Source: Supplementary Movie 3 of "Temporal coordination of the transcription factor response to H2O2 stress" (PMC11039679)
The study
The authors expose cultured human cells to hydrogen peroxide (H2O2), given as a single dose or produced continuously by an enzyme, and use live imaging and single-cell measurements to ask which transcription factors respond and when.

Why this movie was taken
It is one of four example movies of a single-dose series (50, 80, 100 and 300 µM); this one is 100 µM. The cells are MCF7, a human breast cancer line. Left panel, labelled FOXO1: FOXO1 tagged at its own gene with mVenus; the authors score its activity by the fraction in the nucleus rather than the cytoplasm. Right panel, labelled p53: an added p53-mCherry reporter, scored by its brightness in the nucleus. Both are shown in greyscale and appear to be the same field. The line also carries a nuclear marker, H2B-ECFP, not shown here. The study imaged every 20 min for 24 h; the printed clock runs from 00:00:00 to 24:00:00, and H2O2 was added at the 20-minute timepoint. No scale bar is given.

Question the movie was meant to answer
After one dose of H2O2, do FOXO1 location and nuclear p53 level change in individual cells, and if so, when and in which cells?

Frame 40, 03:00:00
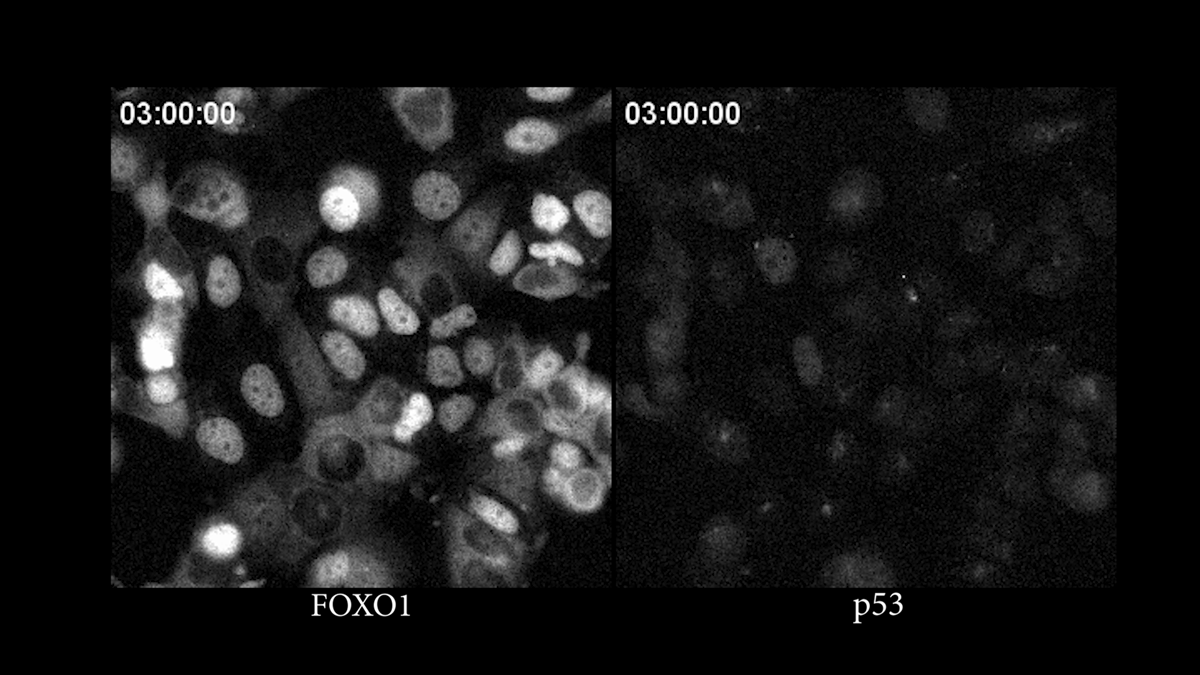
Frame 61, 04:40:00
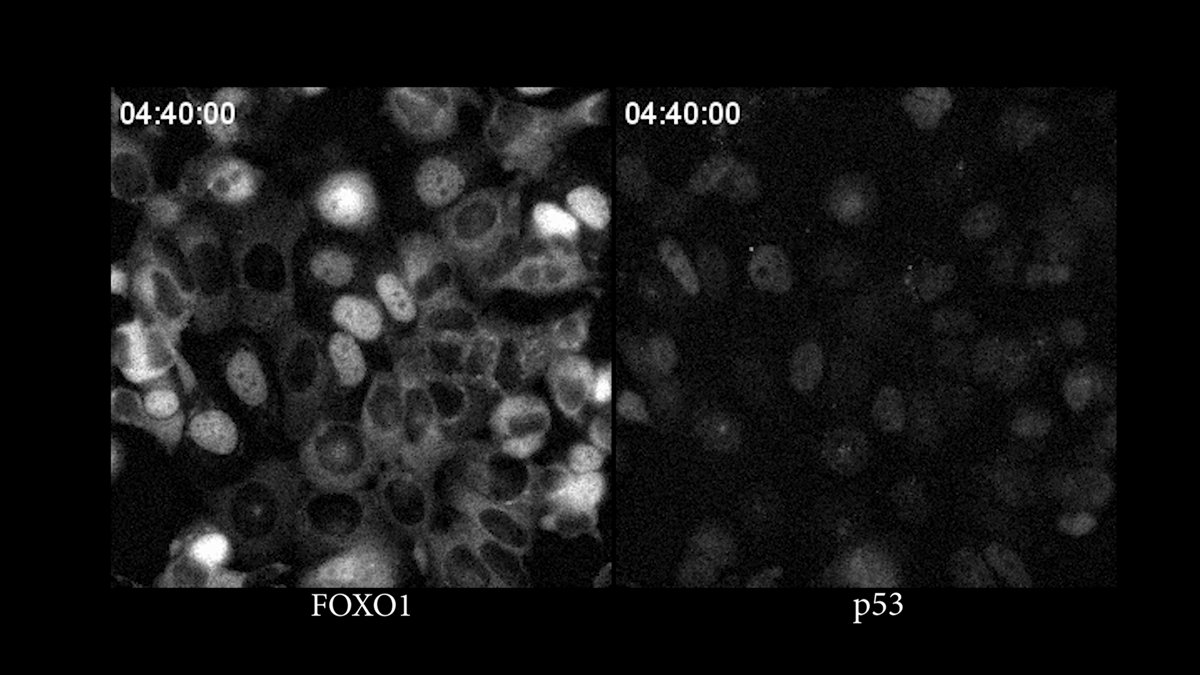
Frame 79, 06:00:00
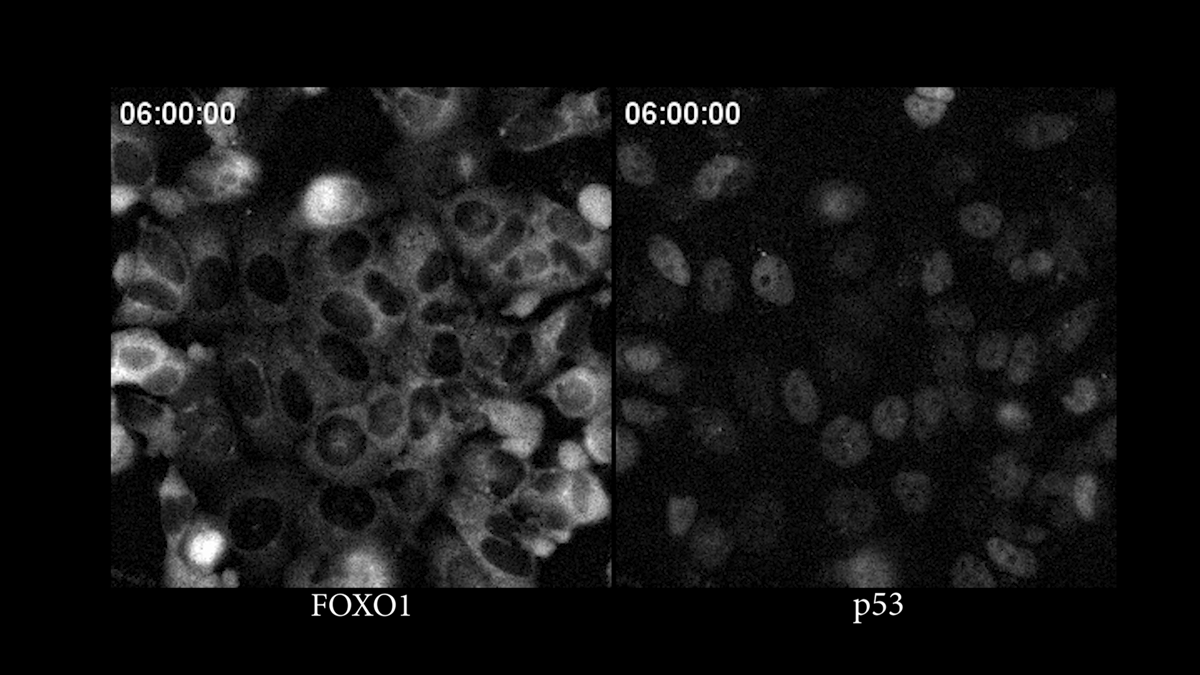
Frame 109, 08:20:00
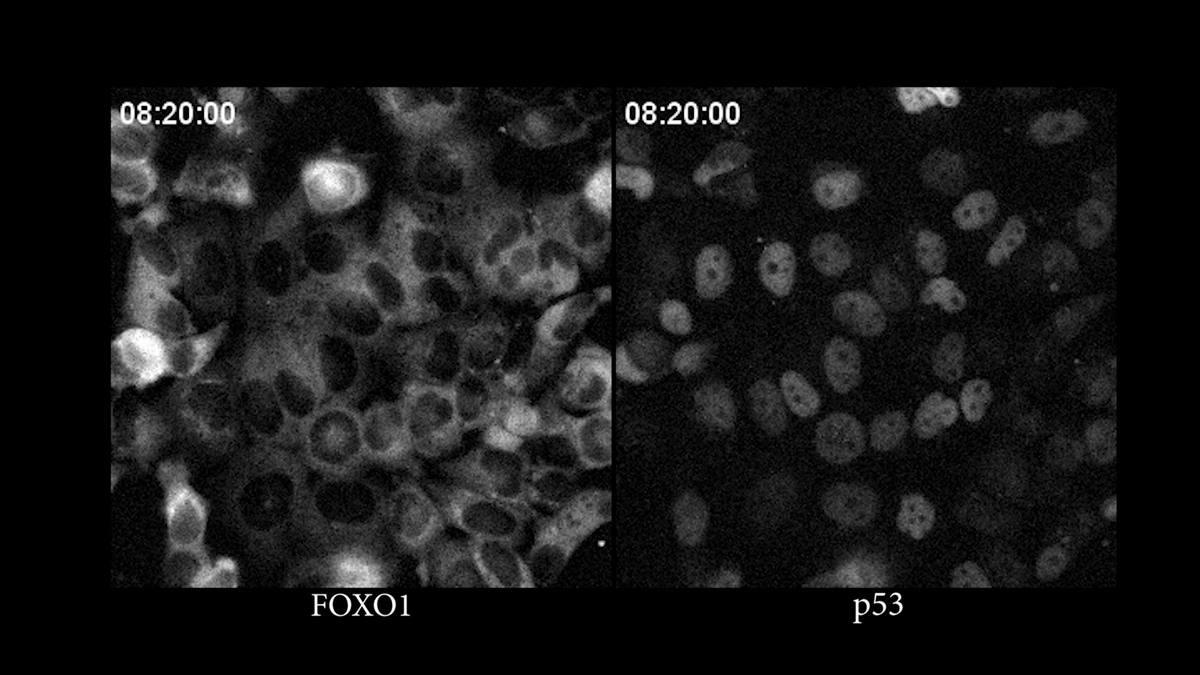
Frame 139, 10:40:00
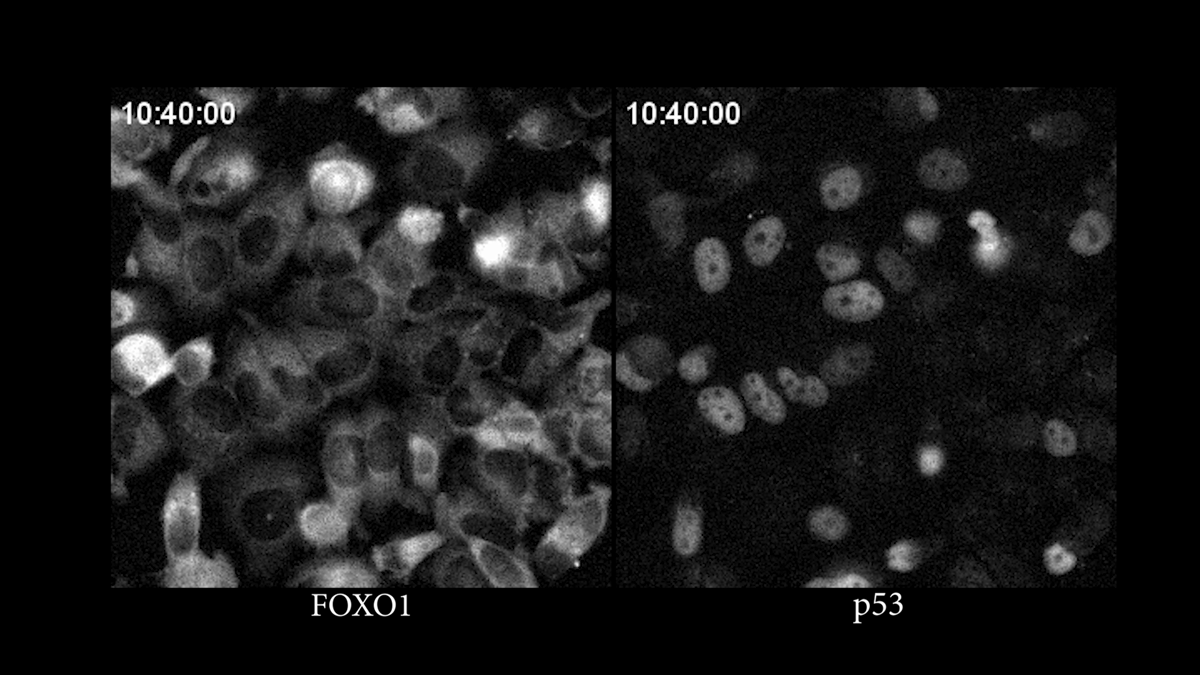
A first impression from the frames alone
How long a cell keeps FOXO1 nuclear appears to set when p53 rises, and perhaps how high. Seen: right-hand and lower cells lose nuclear FOXO1 by about 04:40 and carry a modest p53 pulse at about 06:00 to 07:20. Central and left-hand cells release FOXO1 at about 05:00 and become p53-bright only by 08:00 to 08:40. By eye, at 09:20 to 10:40 they look brighter than the early group did at its peak. Notes put the lag after exit at more than two hours in the late group. Inference: FOXO1 nuclear time may report the peroxide load each cell experienced, with the same oxidised state blocking p53 build-up (through translation arrest, or oxidation of p53 or ATM/CHK2 partners) while damage accrues. A longer block could then release a larger p53 response. The order is fairly secure; the amplitude relation is only a visual impression.

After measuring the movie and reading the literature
P53 rises only after FOXO1 leaves the nucleus
In 29 of 29 breast cancer cells followed after one peroxide dose, p53 climbed only after FOXO1 left the nucleus, so cells that held FOXO1 longer raised p53 later; they also raised it higher in this one field, but that did not repeat at a slightly lower dose.

The test that decides whether the new part of this finding matters came out against it. The first reader suspected that cells holding FOXO1 in the nucleus longer later raise p53 higher. At 100 uM this is measurable, but in 13 cells from the 80 uM movie it is absent (rho -0.40, p=0.18). Hold times hardly vary there, so that test is weak, but there is no replication.

What is firm is the order. In 29 hand-tracked cells of the 100 uM movie, FOXO1 leaves the nucleus abruptly, between 2.3 and 5.8 h. None of the 29 reaches a quarter of its p53 rise before that. Cells that release FOXO1 late raise p53 late, with rank correlation about 0.8. In the 80 uM movie 13 of 13 cells keep the order, though the timing correlation is not significant and three cells already carried bright p53 while FOXO1 was nuclear. The 50 and 300 uM movies agree at field level only.

Two of the first reader's details do not hold. Late cells do not wait longer after exit: early and late exiters both take about 2.6 h to a quarter of their rise. Right-hand cells are not generally early, though 7 of 7 lower cells are.

The height relation at 100 uM has rho 0.54 in 29 cells and 0.68 in 20 survivors, and none in the 9 cells that soon die. It falls to 0.38 after adjusting for position, baseline and FOXO1 brightness. At 80 uM, reporter level visibly dominates height in some cells. I regard it as one field's result.

The paper already states the order and plots it, cell by cell in Fig. 2d and aligned in Fig. 2f, and repeats it in MCF10A in Supplementary Fig. 2. It also links death with longer FOXO1 and higher p53. Its 100 uM heat map shows bright p53 in cells with little FOXO1, which warns against a simple duration-to-height rule. Left over as mine is the constant lag per cell, a small refinement.

The cause is untested here. The authors' explanation, peroxiredoxin hyperoxidation and its repair by sulfiredoxin, is supported by their perturbations. Whether damage builds during the hold, or a heavier effective dose causes both, cannot be separated: the paper says bolus peroxide is gone within two hours. Translation arrest or oxidised p53 or ATM were not measured. The authors' existing traces, 288 cells at 100 uM, could settle the height question directly.

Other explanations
All causes below are untested in this movie.
1. Height relation is particular to this field (position, nuclear shape, few cells). For: not repeated at 80 uM; adjusting for everything lowers it to 0.38; dim flat nuclei 25, 30, 31 exit early. Against: removing 25, 30, 31, 33 leaves 0.51, survivors adjusted for position 0.67, near-neighbour pairs concordant 30 of 40 (pairs share cells). About 0.35.
2. Damage accrues DURING the hold (first reader). For: 100 uM correlation. Against: bolus peroxide is gone within two hours per the paper; no relation at 80 uM. About 0.15.
3. Reporter expression sets height. For: at 80 uM the three p53-bright cells g, h, i exit early and include the tallest peak (223 units), so expression clearly matters there. Against at 100 uM: baseline vs exit rho -0.19 and vs peak 0.26, both ns. About 0.15.
4. Translation arrest, or oxidation of p53, ATM or CHK2, as the block: no measurement; cannot tell.
5. Bleed-through, drift, bleaching: bright FOXO1 nuclei are p53-dim and background is flat. Under 0.03.

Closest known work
Nearest, opened: PMC11039679 (source). Same cells, order, sorted single-cell maps and exit-aligned medians. Left over: a per-cell statement that lag is independent of hold time at 100 uM, and an unreplicated height relation. PMC10187433 (preprint, opened): the same statements on order, duration, about 1 h lag and death. Lasick, Jose et al. (cited there for longer FOXO activation in dying cells): searched, not found in the index, not opened. PMC4299375 (abstract opening only): total p53 rises with damage strength; different stress, no FOXO1. PMC11852172 (abstract opening only): PRX/SRX hyperoxidation modelling, no p53.

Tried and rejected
Three automatic trackers swapped or merged nuclei, replaced by hand-placed, strip-checked tracks. A fixed-threshold p53 onset failed on dim cells 25, 30, 31 and caught a second pulse in cell 33; replaced by fractional onset within the first pulse. A check was a syntax error. Longer lag in late cells: tested, not found. Height relation at 80 uM: tested, not found. Tests still missing: all-cell tracking with H2B, several fields per dose, redox sensor, nascent translation, early catalase; none can be run from these files. Crowded edge clusters and multilobed cells were not tracked, so the cells are not a random sample.

